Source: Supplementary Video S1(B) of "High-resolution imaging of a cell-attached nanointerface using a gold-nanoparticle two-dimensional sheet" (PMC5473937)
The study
The authors test a microscope substrate, a single layer of self-assembled, oleylamine-capped gold nanoparticles on a cover slip, designed to excite fluorescence only very near its surface. They image the side of cultured cells that faces the substrate and compare the sheet with plain glass.

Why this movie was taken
It is a live-cell test; most other images in the paper are of fixed cells. NIH-3T3 mouse fibroblasts stably expressing Venus-paxillin (a fluorescently tagged focal-adhesion protein; brighter grey means more signal) were seeded overnight on a gold sheet covered with 10 nm of SiO2. They were filmed at 37 °C under a TIRF microscope with 514 nm excitation, 1 mW and 500 ms exposure, for 140 s. Single greyscale panel, no printed clock or scale bar. Playback is probably 50 times real speed and the full frame about 133 µm wide (both stated for the matching glass movie). Version B is probably the threshold-adjusted copy of the same recording as A; this is not certain.

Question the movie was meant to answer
Where is paxillin signal seen in living cells on this sheet, and how does it change over time?

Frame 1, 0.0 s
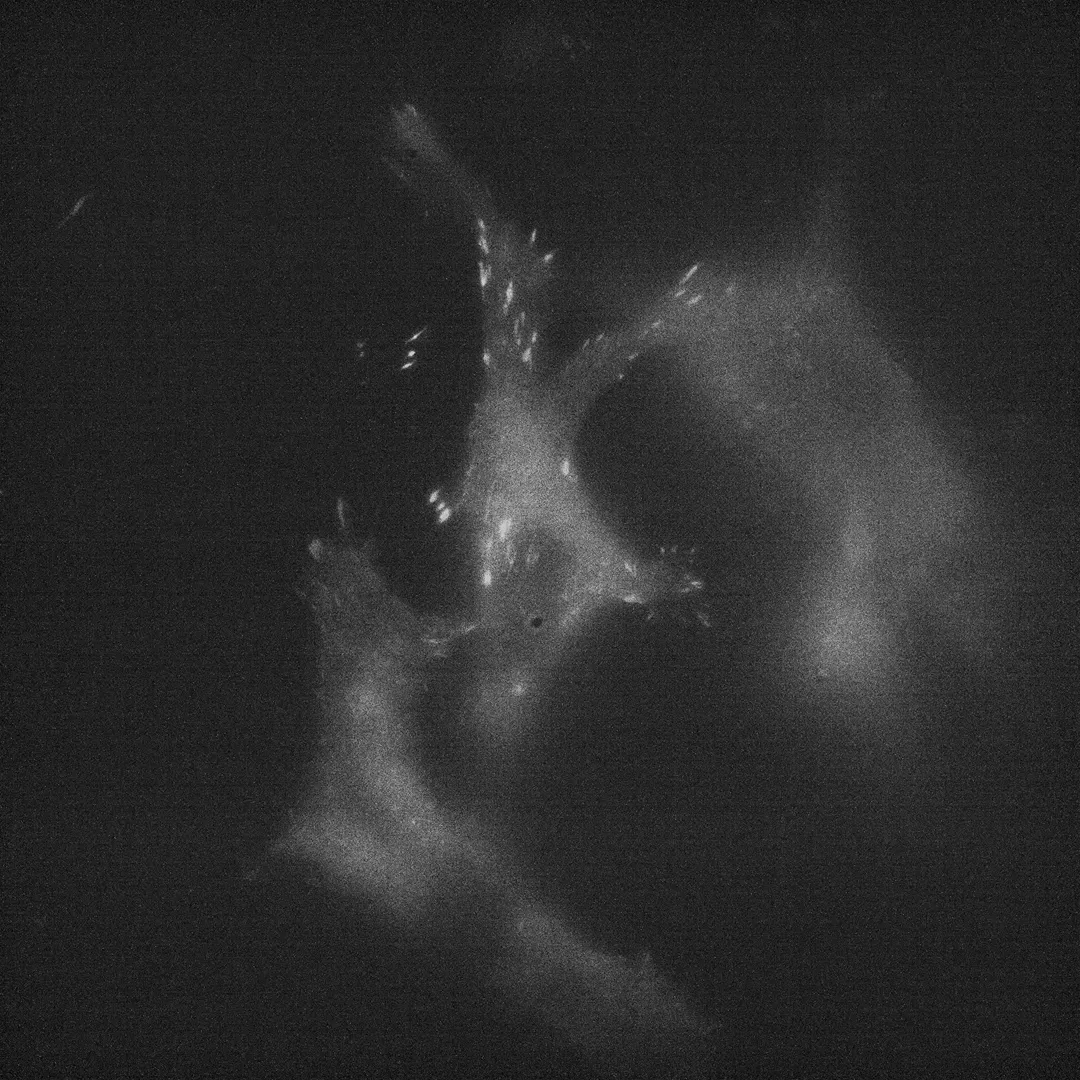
These fibroblasts hold onto the silica-coated gold sheet through focal adhesions, where integrins bind matrix outside the cell and, through talin, vinculin and paxillin, connect to contractile actin bundles inside. Paxillin exchanges between a cytosolic pool and these plaques within seconds to a minute or so, while whole adhesions typically form, mature and disassemble over minutes to tens of minutes. A 140 s recording can therefore catch small adhesions changing but only part of a large one's life, and it tests whether the sheet picks out paxillin at the cell base.

At the start, the central cell is spread and well attached. Venus-paxillin is concentrated in streaks about 1–3 µm long, lined up along its upper arm, beneath its body and at the tip of its side protrusion. Their elongation suggests adhesions maturing under actomyosin tension; the smaller dots fringing the side protrusion are probably younger contacts. The cell bodies also carry a diffuse haze, probably cytosolic paxillin, so the signal is not purely adhesive. The broad neighbour toward the right is mostly haze, with few plaques except along its arm toward the central cell, perhaps because much of it lies above the surface. Isolated streaks beside the central cell probably anchor lamella too thin to see, or are remnants left by retraction.

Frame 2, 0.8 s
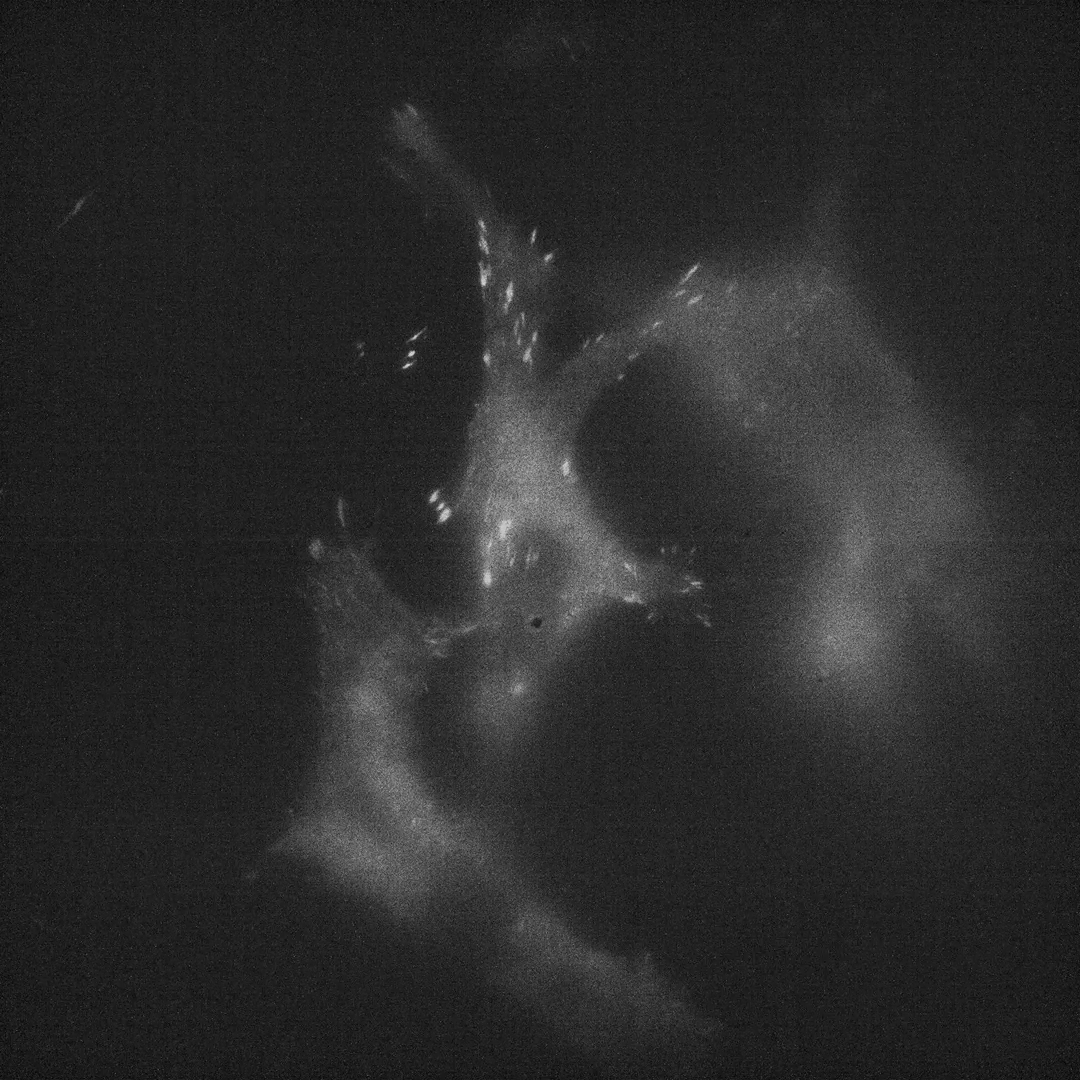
The adhesions hold their positions over this 0.8 s interval, as expected for assemblies that change over tens of seconds or longer. The paxillin streaks along the central cell's upper arm and beneath its body, and those on the neighbour's connecting arm, keep the same places and orientations, and the dots fringing the side protrusion also remain. Paxillin molecules are probably still exchanging within each plaque: in cultured osteoblasts, bleached mature adhesions recover with half-times of about 8 s and 53 s (PMC3460167). Balanced binding and release would leave plaque brightness steady, so this movie cannot show that turnover. The isolated streaks beside the central cell stay put too, which fits either thin lamella or retraction remnants.

The broad neighbour's diffuse signal keeps its distribution. It dims only slightly, together with the other cells and the empty background, so no movement of cytoplasm above the surface is resolved here.

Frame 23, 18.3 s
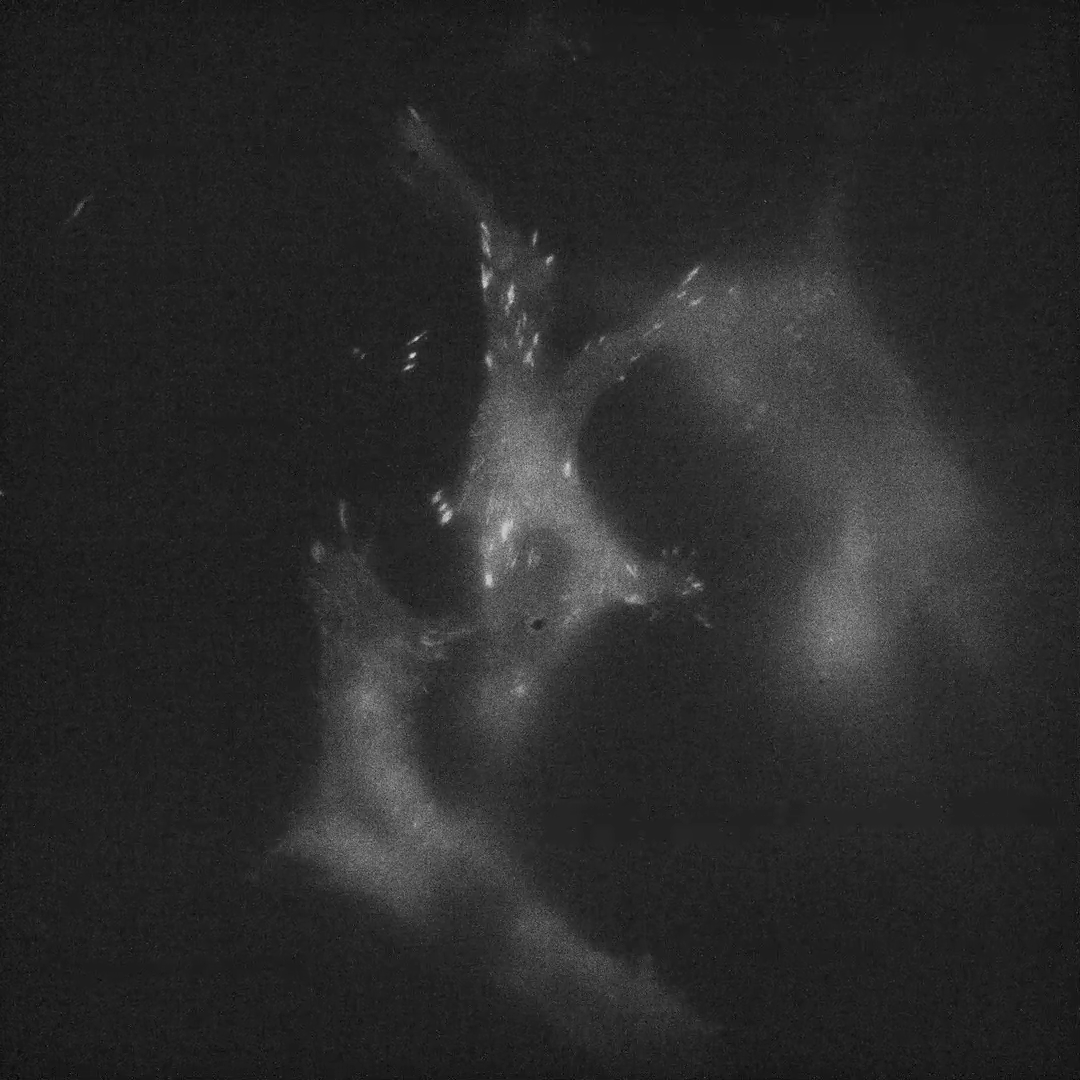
The fibroblasts keep their large adhesions while their least anchored parts begin to change over these roughly 17 s. The lower neighbour's process toward the central cell shortens: signal in its far part falls by about a quarter, and the bright patch behind it moves back by nearly 1 µm. Haze at the far end of the central cell's upper arm also thins, although the paxillin streak at its tip stays, so this margin is probably starting to narrow or lift.

The small dots around the side protrusion lose about a third of their paxillin signal, whereas the plaques in the upper arm and the contact at the protrusion's tip lose almost none. Early disassembly of young contacts fits this better than bleaching or defocus, which should affect both. The large plaques keep their spacing apart from a common displacement of about 0.3 µm, which also carries the isolated streaks and is therefore drift rather than traction. Stable plaques suggest that actomyosin pull and integrin anchorage are nearly balanced there, with paxillin loss and recruitment probably matched. The broad neighbour's brightest haze shifts by about 1 µm over its fixed plaques.

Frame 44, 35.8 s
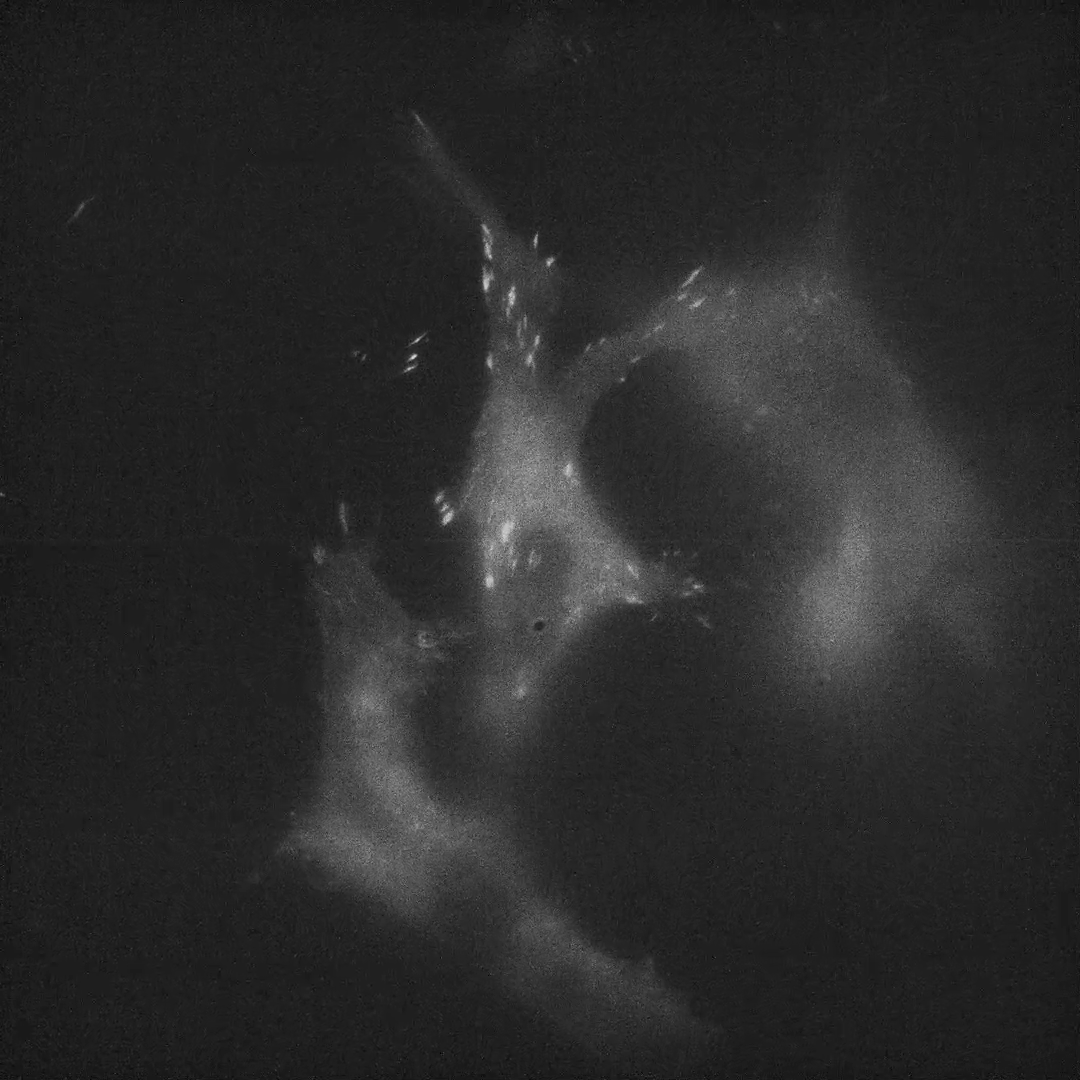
The central fibroblast remodels the far end of its upper arm while its main anchorage holds. The blunt, hazy tip, with signal along both margins, thins progressively to a narrow strand ending in a fine paxillin streak, and its other margin fades. The sheet of cytoplasm there has probably narrowed or lifted from the surface, leaving the strand tethered by its end contact. A slight focus change could contribute, but the plaques just below stay sharp, arguing against focus alone.

The process that the lower neighbour extends toward the central cell keeps losing signal at its far end, through further withdrawal or lifting. Around the side protrusion, the dots on the upper side have now lost more than half of their starting signal, while those on the lower side and the tip contact hold, so individual small contacts are probably disassembling.

Elsewhere, the elongated plaques keep nearly the same arrangement apart from shared drift, consistent with mature, loaded adhesions outlasting changes at thin cell margins. The broad neighbour's brightest haze moves by about 2 µm toward the end of the cell that carries the connecting arm. Its plaques do not follow, so cytoplasm or the cell body is probably shifting above the surface.

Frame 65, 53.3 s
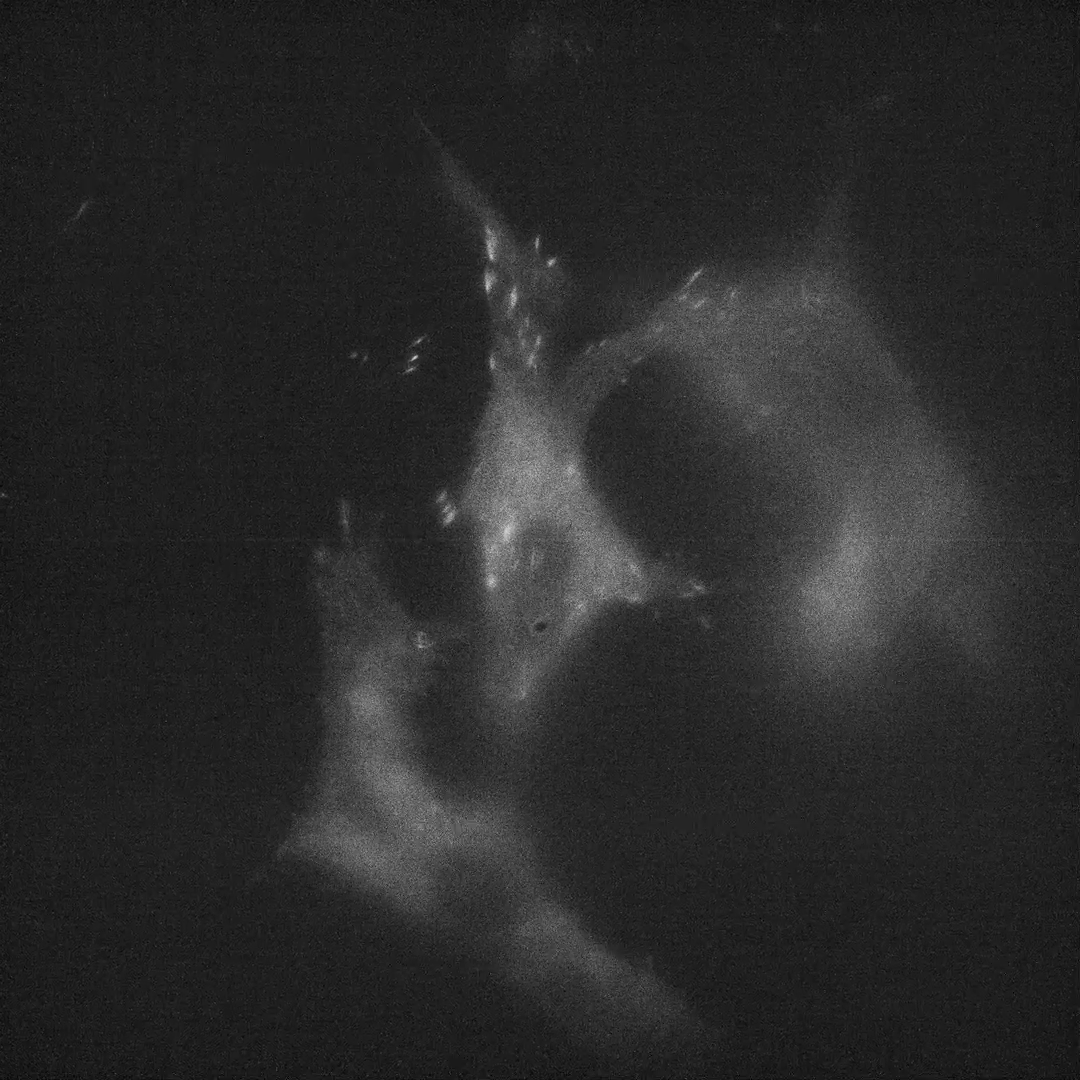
The central fibroblast withdraws or lifts the end of its upper arm, and tension now appears to move some adhesions as well. The remaining haze narrows to a tapering strand and recedes by several micrometres, its outer margin disappears, and the paxillin streak at its tip fades, mostly late in the interval. The streak still marks the tip, and no sudden release is visible. The outermost plaque streak on the arm's margin slides inward by about 0.5 µm beyond drift while keeping its paxillin. The plaque cluster on the edge facing the lower neighbour also slides about 0.5 µm toward the cell body. Inward sliding suggests plaques slipping or remodelling under load rather than a perfectly fixed anchorage.

The upper fringe dots of the side protrusion are almost lost, while the tip contact remains. Large plaques in all three cells and the isolated streaks dim too, but the cytosolic haze does not, so slight defocus or bleaching near the surface explains the shared part.

The lower neighbour's haze spreads along one side of a dim oval, probably its nucleus, which now looks enclosed. Cytoplasm has probably flowed in or settled nearer the surface there.

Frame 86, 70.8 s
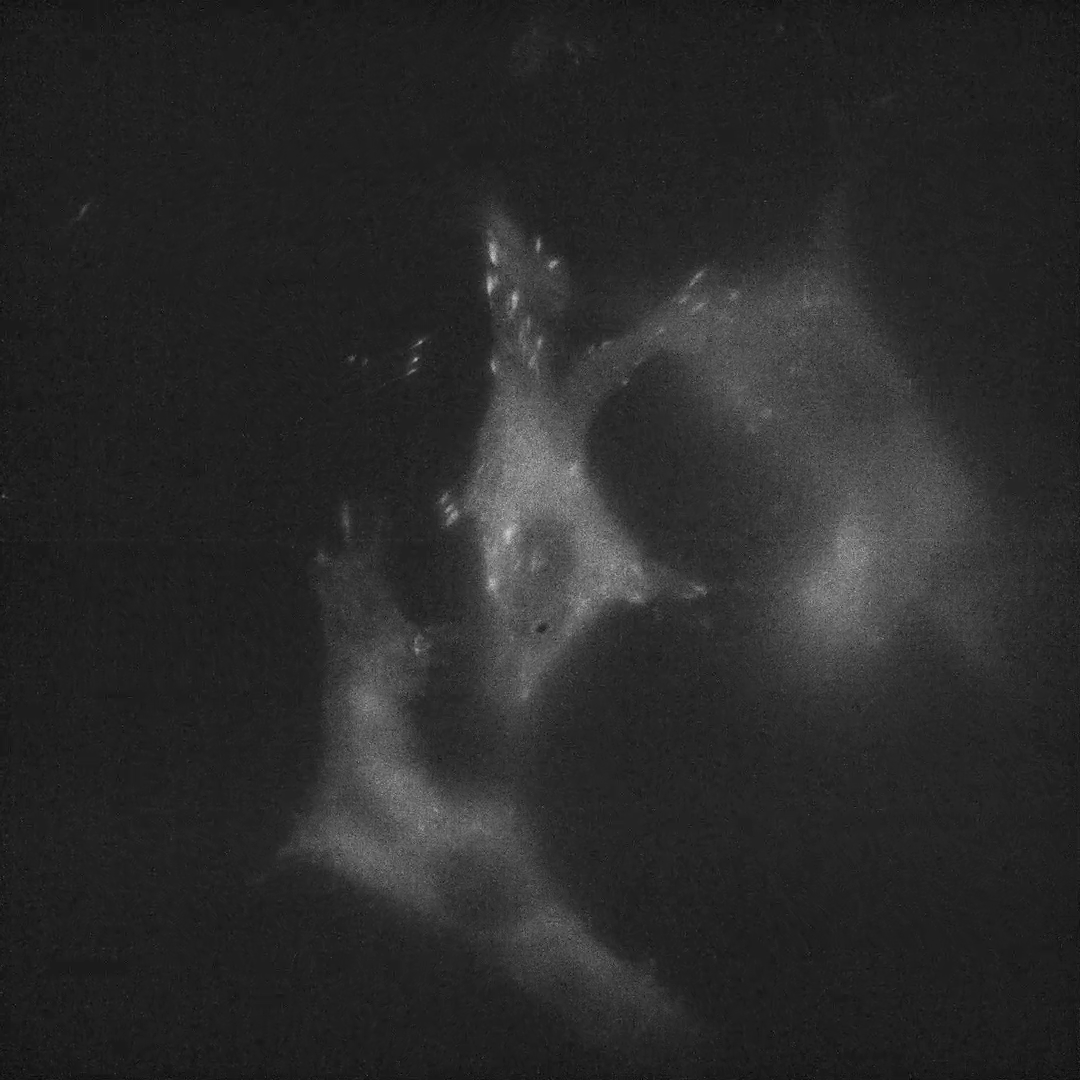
The central fibroblast pulls in most of what was left of its upper arm. Within about 2 s the tapering strand parts from its tip contact, which stays behind as a very faint paxillin streak for roughly 10 s. The free end then shortens at about 0.4 µm/s, leaving a blunt stub just beyond the first large plaques. This directional shortening favours withdrawal over simple lifting or defocus, though a lifted tip could contribute. Cortical and actomyosin tension could draw back a strand with no plaques along it, and the steady speed argues against an elastic snap. The residue suggests that the strand let go of part of its contact instead of carrying it along.

The outermost plaque streak on the arm's margin loses about 1.5 µm from its far end as the edge approaches, yet its total paxillin hardly falls, so it is probably compacting under load. The neighbouring plaques barely move. The lobe beside them fills slightly, perhaps with returned cytoplasm.

Around the side protrusion, the upper dots are gone and the lower ones faint while the tip contact persists. Haze at the central cell's lower end continues to thin, so that end is probably narrowing or lifting too.

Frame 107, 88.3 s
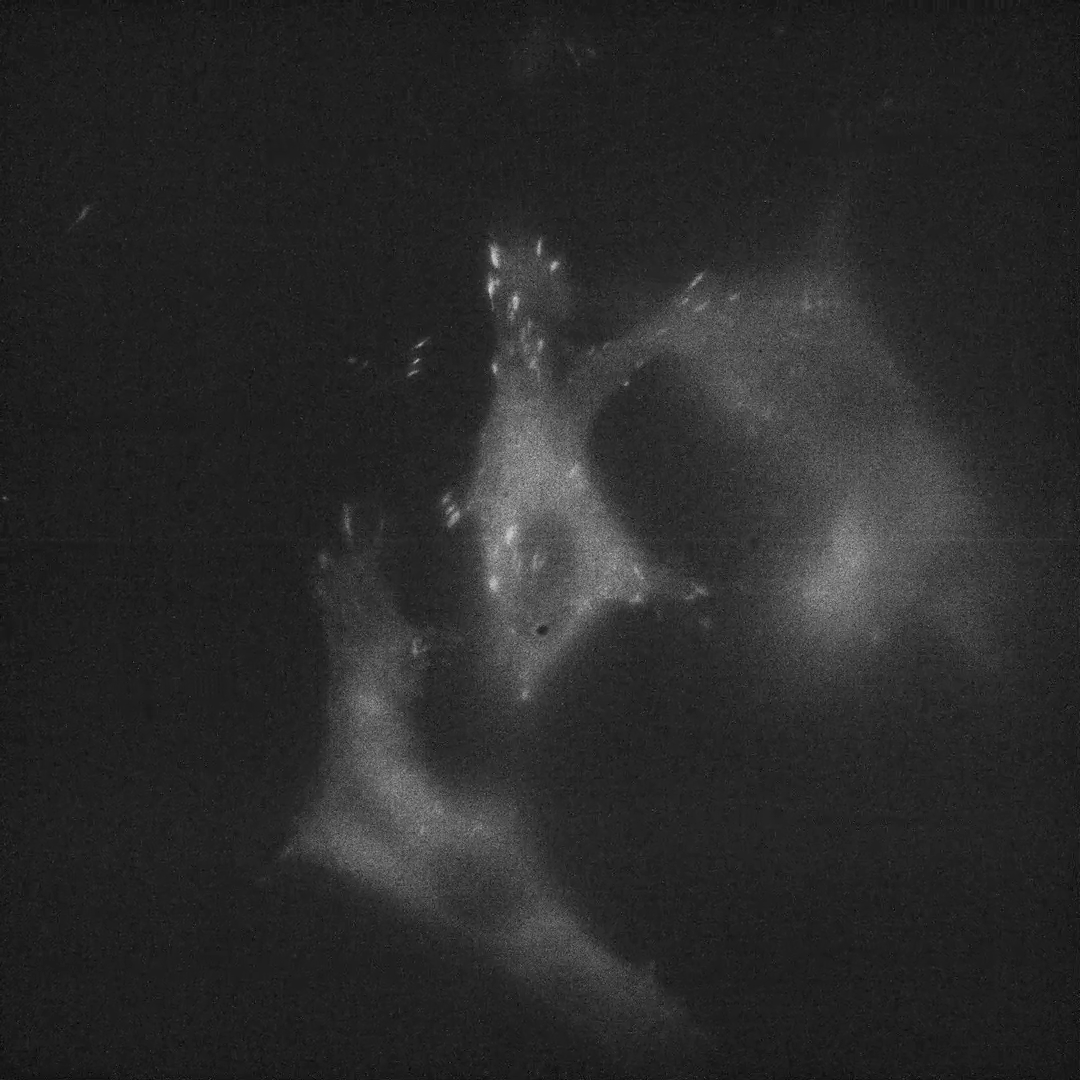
The central fibroblast nearly finishes withdrawing its upper arm and slows sharply at its anchors. The blunt stub retreats by about 3.5 µm, fast at first and then at no more than about a fifth of its earlier speed as the haze comes level with the outermost paxillin plaques. The plaques flanking this new end slide inward by only about 0.2 µm and do not weaken as the edge arrives, so integrin anchorage there probably now nearly balances the cortical and actomyosin tension that drew in the unanchored strand. That they act as a mechanical brake is an inference, since force is not measured.

Many plaques look somewhat crisper, including the streak at the lower neighbour's front and a spot at the central cell's lower end. Strengthening in separate cells suggests improved focus for part of this. The lower dots beside the side protrusion return with it, but the upper ones do not, which supports true loss of those contacts. At the lower neighbour's front, a faint second paxillin streak becomes visible beside the first, where none was seen even in the sharp opening frames; it may be a new adhesion. The plaque cluster on the central cell's opposite edge continues to slide slowly inward.

